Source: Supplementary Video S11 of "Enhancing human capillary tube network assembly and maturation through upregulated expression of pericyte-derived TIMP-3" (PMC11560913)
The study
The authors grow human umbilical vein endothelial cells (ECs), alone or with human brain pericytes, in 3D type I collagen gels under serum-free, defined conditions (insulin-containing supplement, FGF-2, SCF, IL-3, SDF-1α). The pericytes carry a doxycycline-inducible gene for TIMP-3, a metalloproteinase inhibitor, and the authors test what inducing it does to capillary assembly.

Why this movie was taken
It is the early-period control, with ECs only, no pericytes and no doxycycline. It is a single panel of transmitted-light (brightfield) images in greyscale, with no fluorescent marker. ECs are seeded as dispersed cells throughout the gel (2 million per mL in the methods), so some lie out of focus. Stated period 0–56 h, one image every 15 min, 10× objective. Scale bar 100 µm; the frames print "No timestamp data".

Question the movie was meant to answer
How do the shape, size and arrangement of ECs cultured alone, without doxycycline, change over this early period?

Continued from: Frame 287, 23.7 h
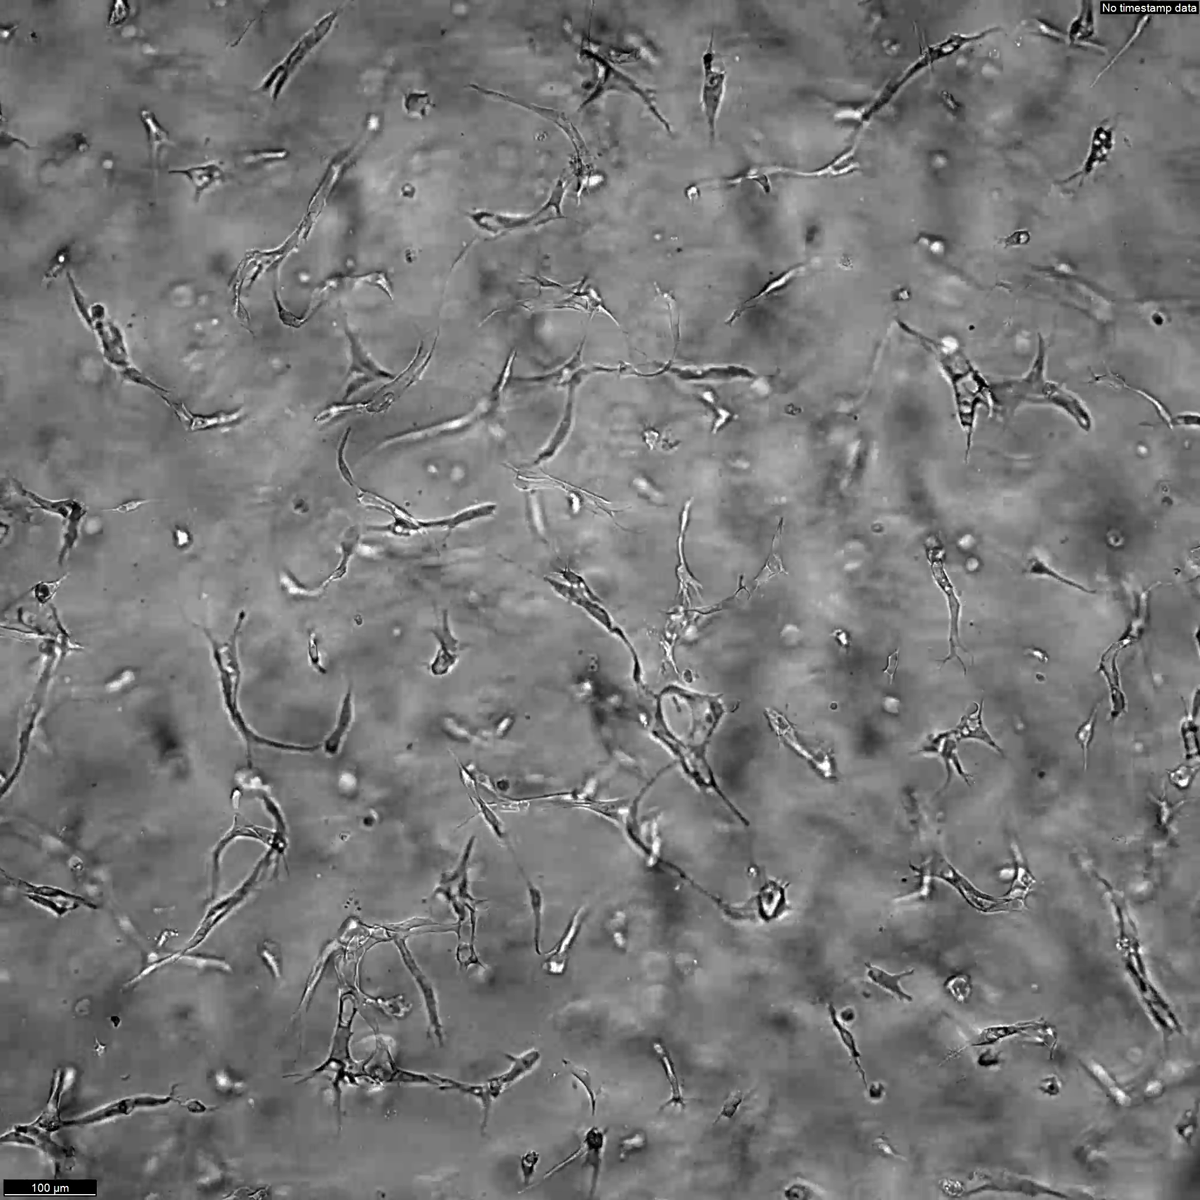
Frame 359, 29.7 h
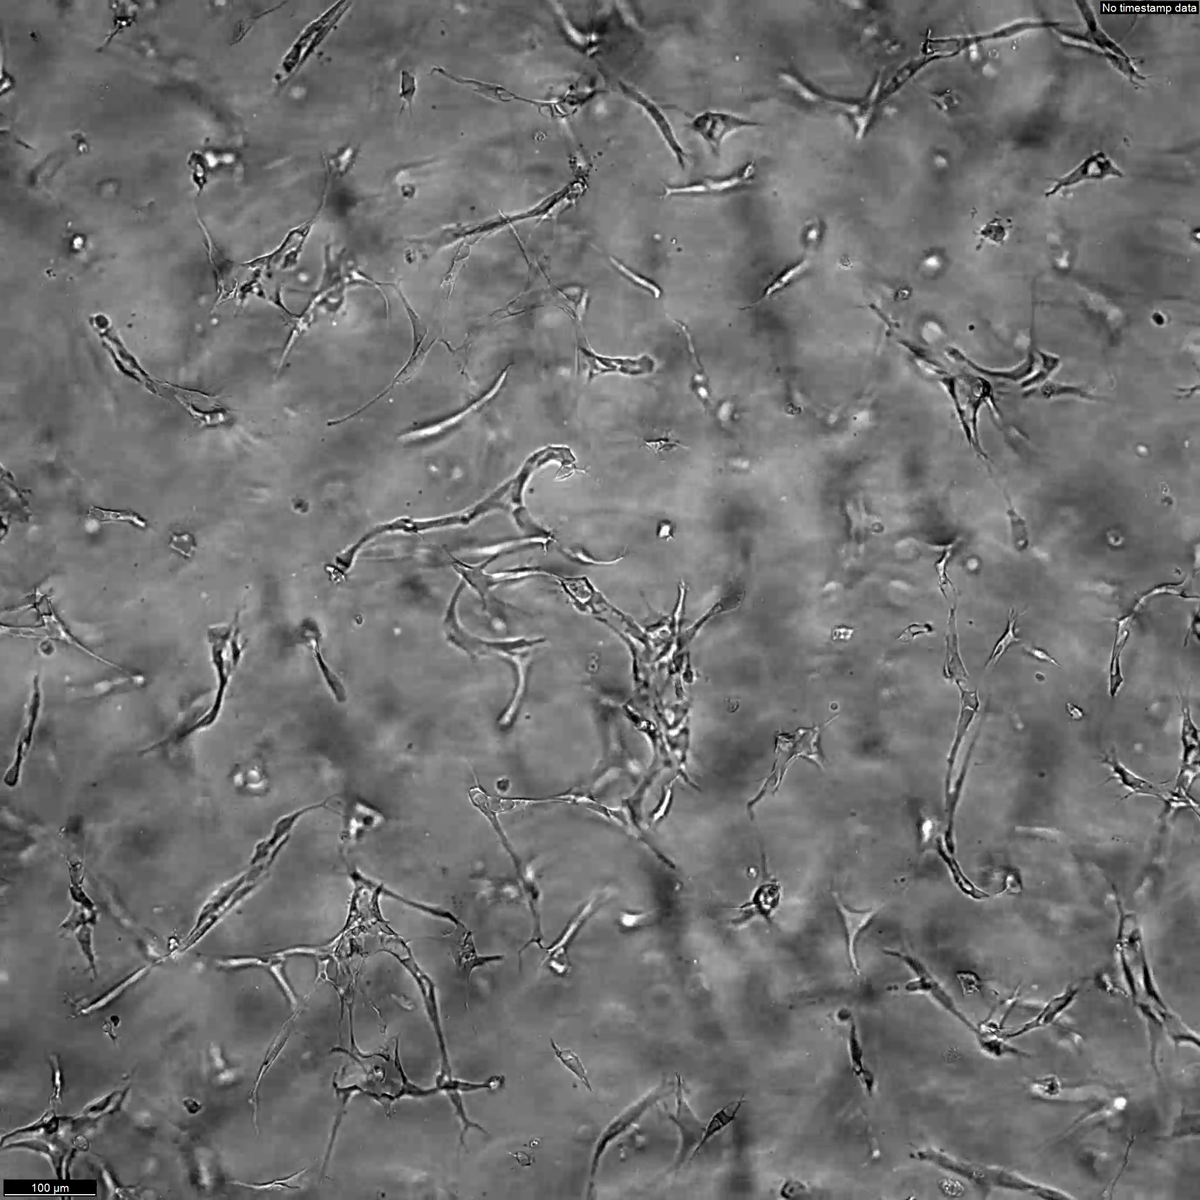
The endothelial cells are consolidating into thicker, longer cords, and the central ring proves not to be a lumen. Its opening shrinks by about 25.7 h and is broken up into small gaps by 26.7 h as neighbouring cells pack in, leaving a dense column roughly 170 µm long. Actomyosin contraction and cell crowding probably closed it; a pressurised lumen should have resisted.

Right of centre, a branched cell reaches the arc-shaped cell below by about 25 h, then meets the spindle above by about 28 h, making a cord near 400 µm long. This stepwise capture suggests that junctions can hold against the pull for several hours, perhaps helped by aligned or cleared collagen. At lower left, a drawn-out cell bridges the long cord and the bottom cluster by about 28 h. At lower right, separate cells join into a V-shaped cord that persists. The divided cell there resolves into two distinct cells by about 25.8 h, which move apart and so strengthen the case for true division.

Losses continue. One cell leaves the arc by 26.7 h and migrates away, the clear-centred round cell detaches from its chain by 28.7 h, and the branched cord above the centre breaks apart. The bottom cluster stretches into a web without its clear space, so that candidate lumen fails too.

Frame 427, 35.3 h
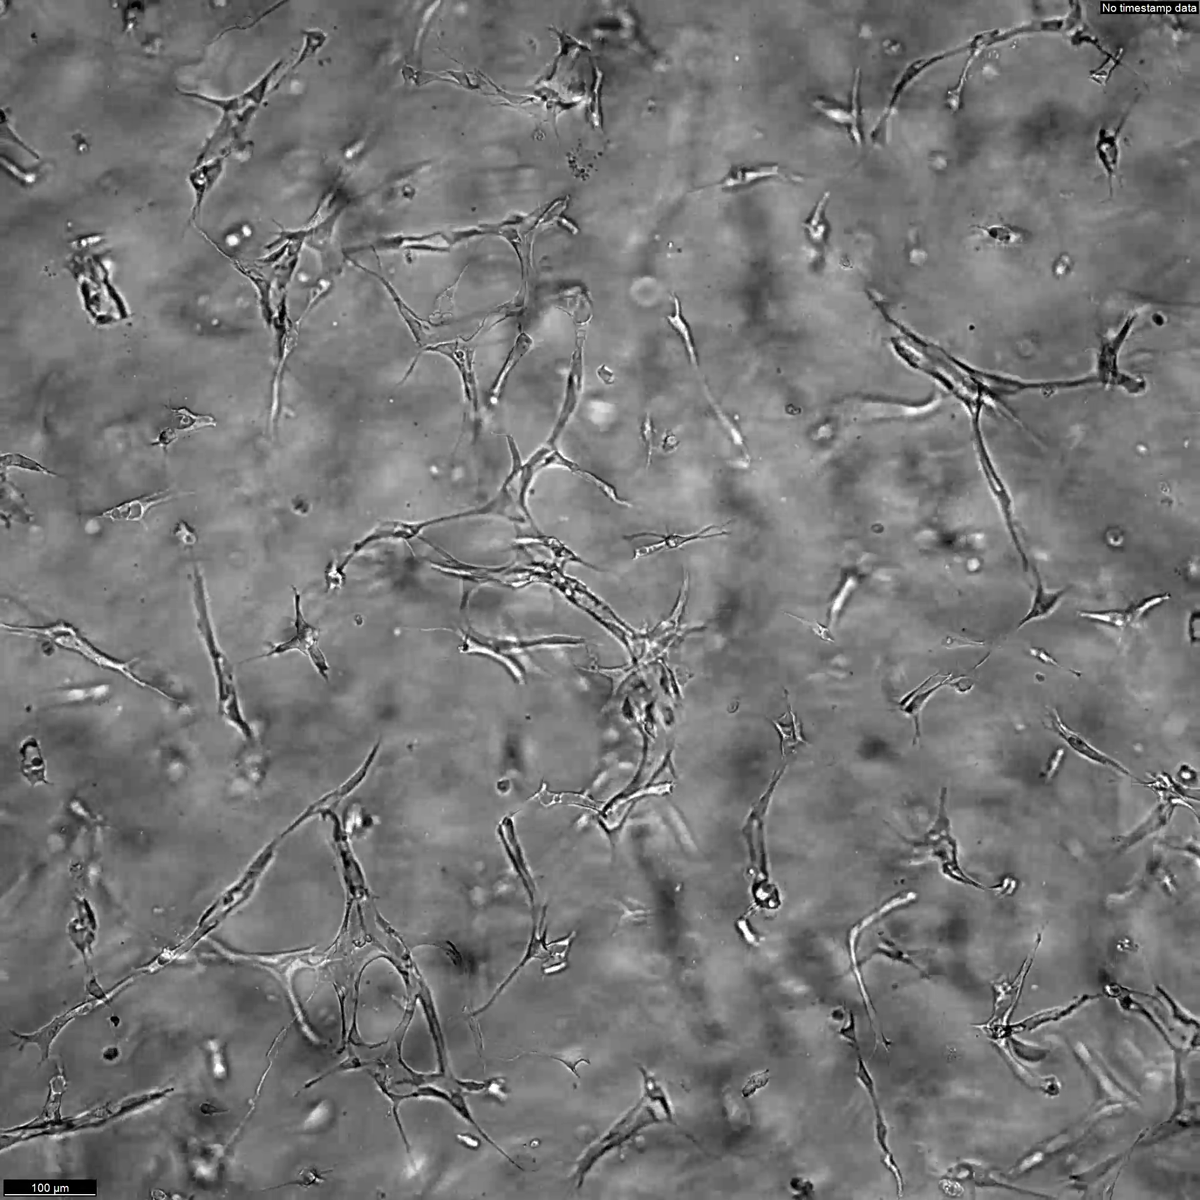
The endothelial cells are splitting between growing networks and failing cords. Their largest gain is around the centre: a clear-centred cell of the re-formed branched group above loses its triangular shape, stretches down and lands on the shoulder of the hooked cord by about 33.8 h, while the hook's own tip stays free. At lower left, the web meets the long cord at its apex by about 31–32 h, enclosing a multicellular triangle. At upper right, a process thickens into a cord roughly 200 µm long and appears to reach a triangular cell at its tip. Several anchors may help these groups share actomyosin tension.

The 400 µm cord right of centre fails this test, so its junctions held for only a few hours. Its middle thins to a thread by 32.5 h and parts by 33.4 h, leaving separate branched cells.

Loops in the web probably surround collagen rather than fluid. At upper left, a cord shortens and widens around a clear interior: a possible lumen, though thick edges of a contracted cell could look similar.

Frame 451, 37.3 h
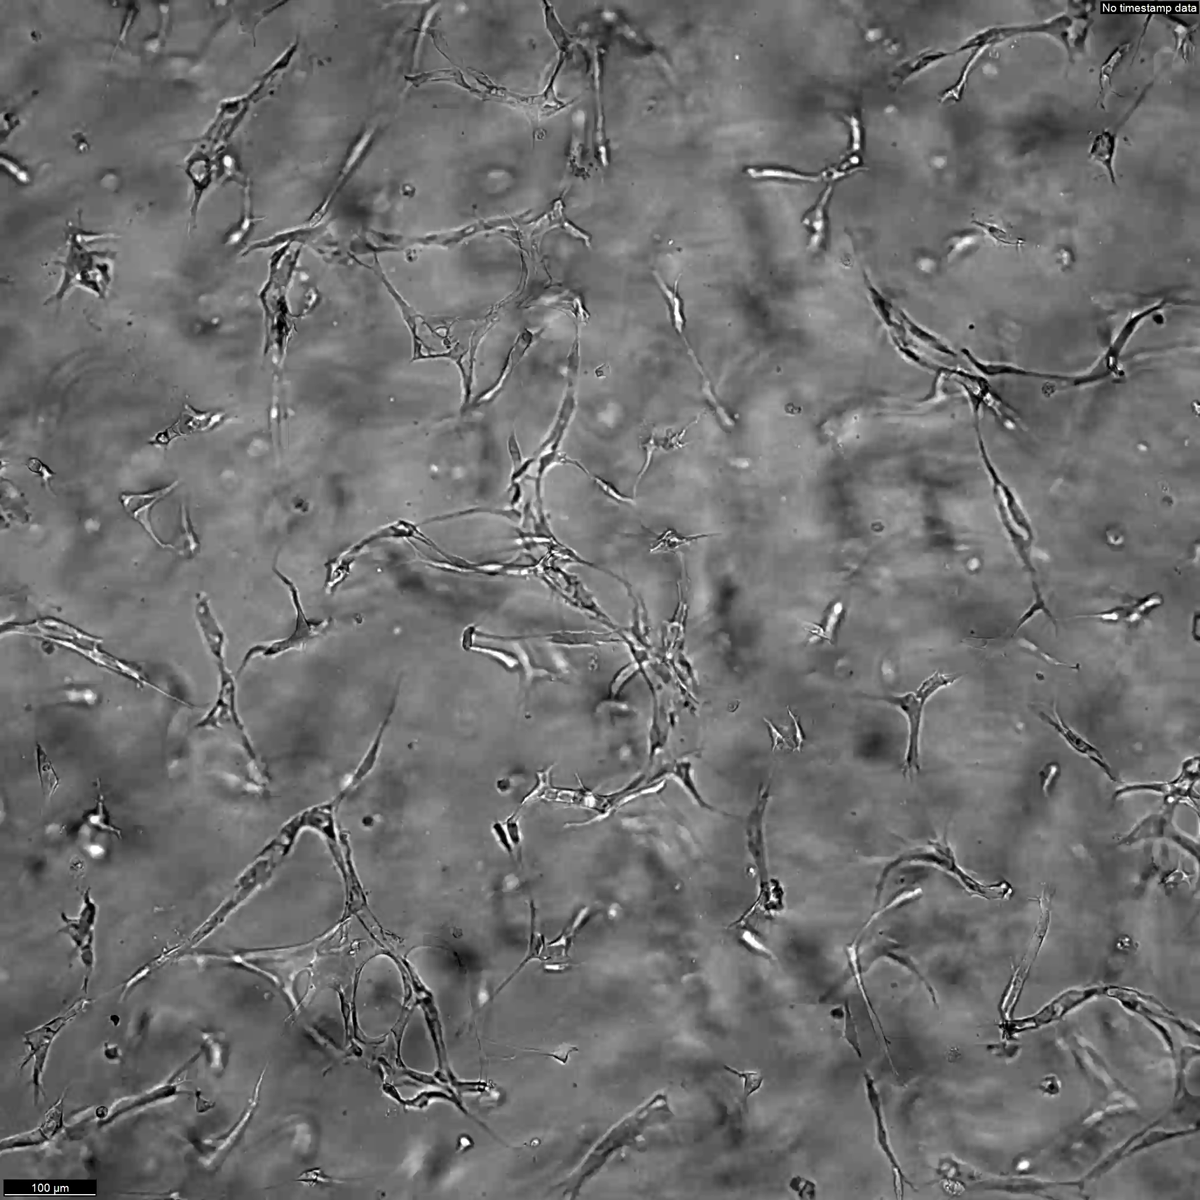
The endothelial cells gain and lose contacts at about the same rate, but the larger assemblies survive better than their outlying links. At upper right, separate cells meet by about 36.3 h as a three-armed group, and at lower right branched cells align into a smoother, thicker cord. Left of centre, the star-shaped cell reaches and appears to join the spindle beside it by about 37 h.

Thin connections fail: the upper-left cord separates from the branched group below, and the long upper-right branch loses its thread to a cell beyond its tip. The long cord's lower-left end thins and retracts, yet the multicellular triangle persists, perhaps because several anchors share actomyosin load.

Below and right of the central column, a spindle holds its upper partner until about 36.9 h, then separates, leaving two small spiky bodies; division or fragmentation remains possible.

The clear interior at upper left collapses into a compact, spiky shape, so contraction or transient vacuolation fits better than a stable lumen.

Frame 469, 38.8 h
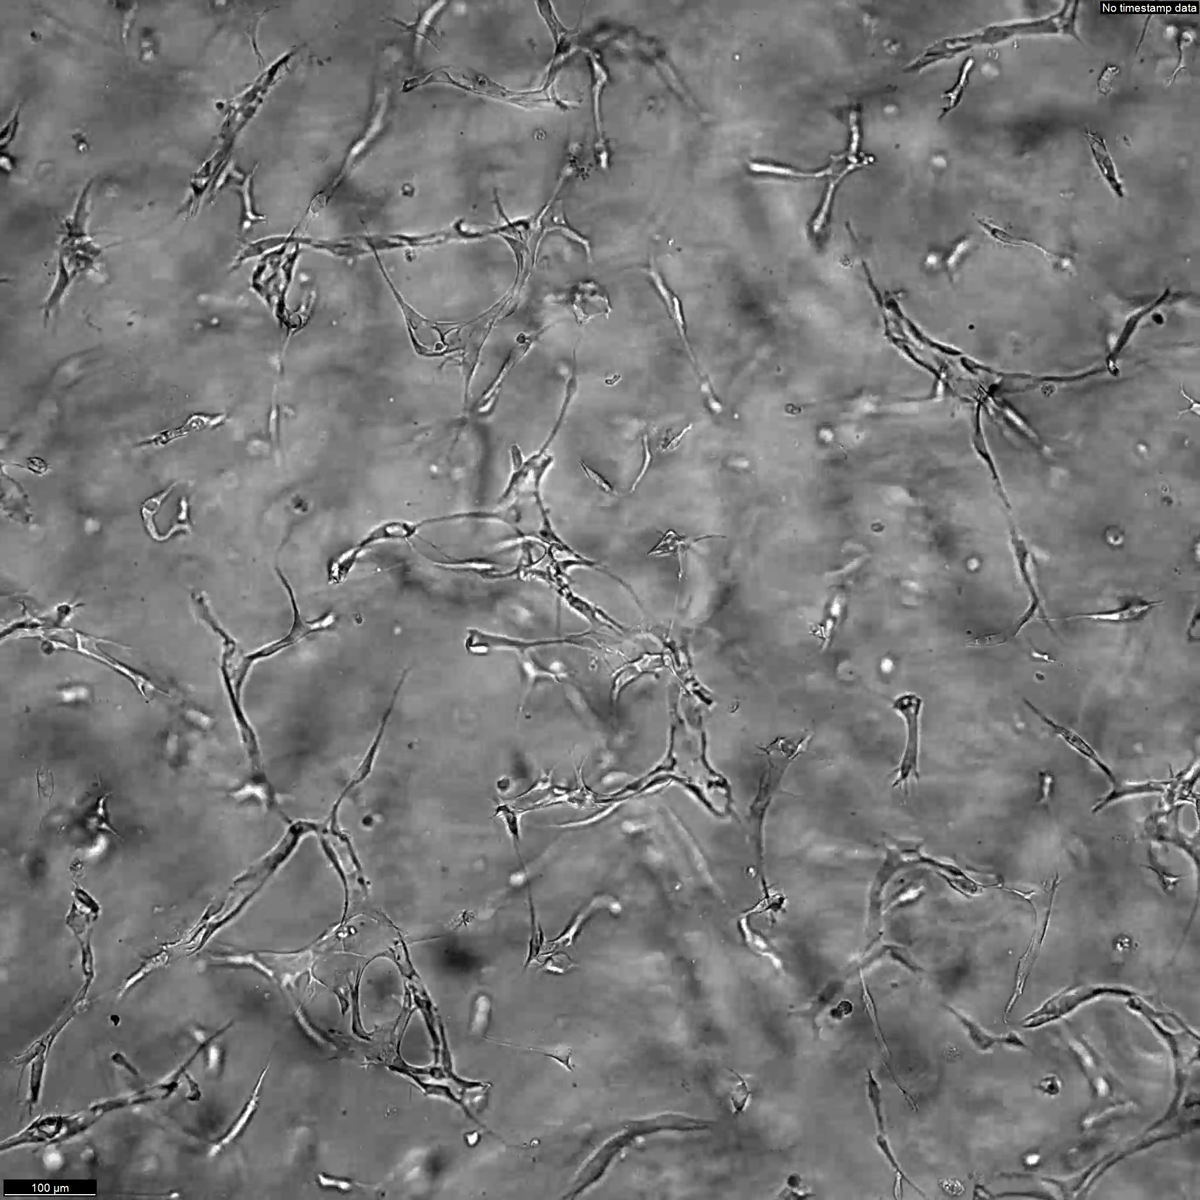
The endothelial cells are redistributing their links: they release old branch points while reaching new partners. At lower right, the arc-shaped cord's left-hand branch point comes apart as one cell withdraws sideways and the upright spindle thins. The spindle's upper end instead appears to meet a fine process from the hooked cell above by 38.8 h. Left of centre, the star-shaped cell smooths into a long Y and seems to reach the multicellular triangle's apex. Such swaps probably reflect actomyosin pull with fresh actin-driven extension.

Near the centre, the cord linking the hooked group upward thins to a thread as its cells gather at either end. The lower column opens into two strands around an elongated gap, more likely collagen than lumen, as with the earlier ring.

The two small spiky bodies are bridged by 37.8 h and regain the spindle's tip by about 38 h, so division or fragmentation now looks less likely than one cell with its middle obscured.

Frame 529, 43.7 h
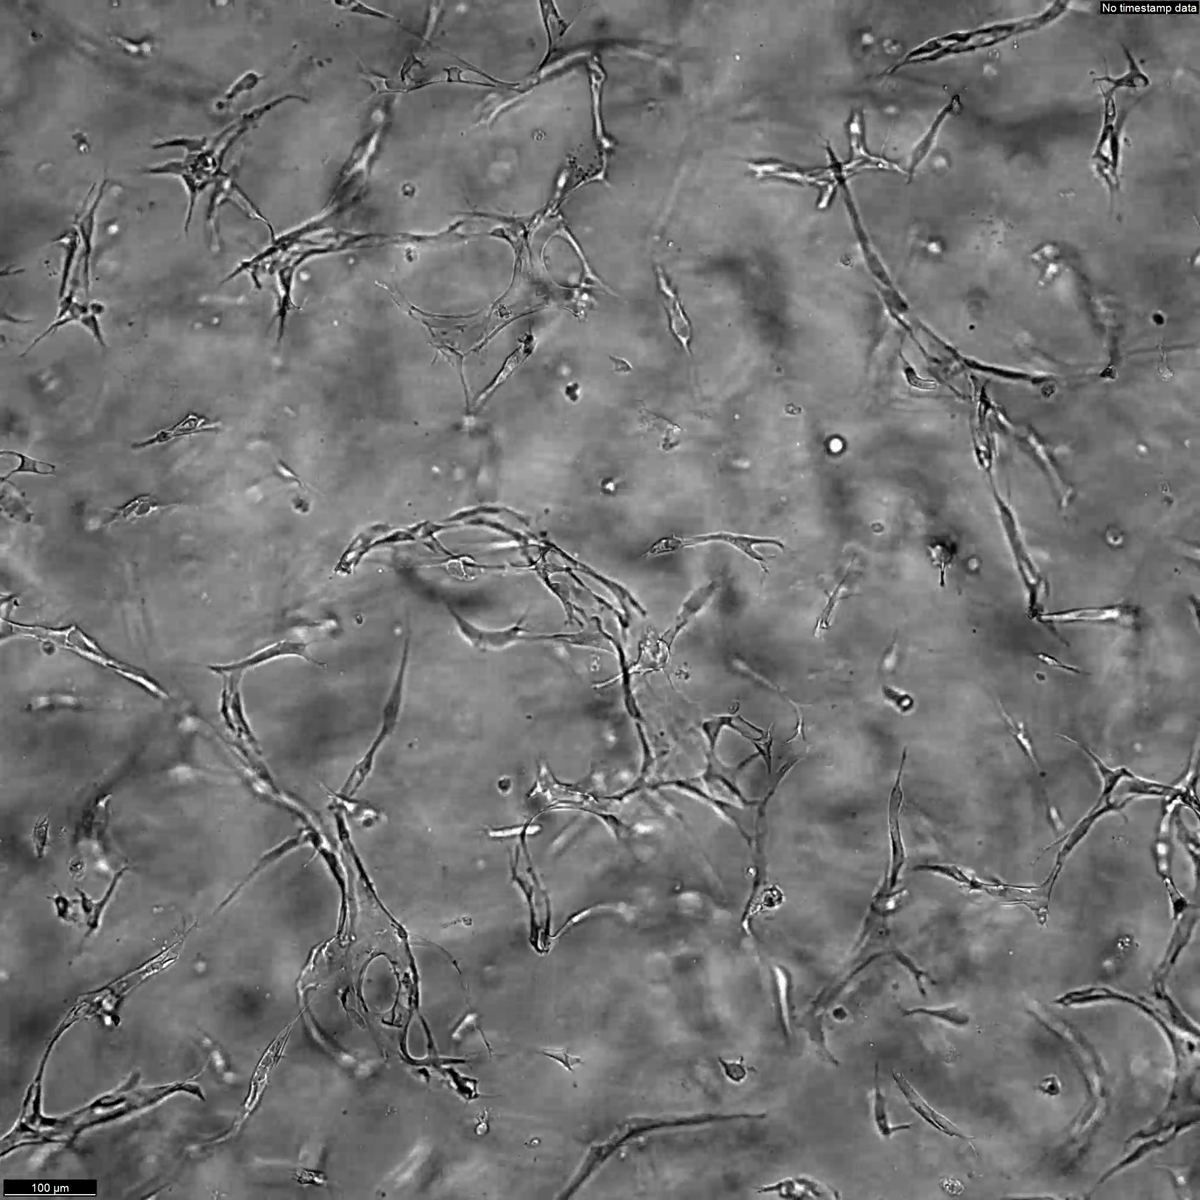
The endothelial cells are rebuilding the central network after its lower column fails. Its two strands draw together and part by about 41.3 h, before a dark, thick process descends from the upper group and restores the link by about 42.9 h. Rapid reconnection along nearly the same route could reflect re-use of a collagen tunnel or aligned fibrils, although neither is resolved. On the column's right, released cells join a neighbouring spindle and enclose a new loop about 50 µm wide, probably around collagen.

Other assemblies also exchange anchors. At upper right, the branch reaches the three-armed group by about 40 h; at left, the cord from the edge appears to join the Y-shaped cell and the triangle's apex. The hooked group loses its upward thread as its cells gather into an arch.

The multicellular triangle has opened: its web arm withdraws by about 40 h and its left side thins to a thread by about 41 h, so multiple anchors did not protect it indefinitely. No stable lumen is evident.

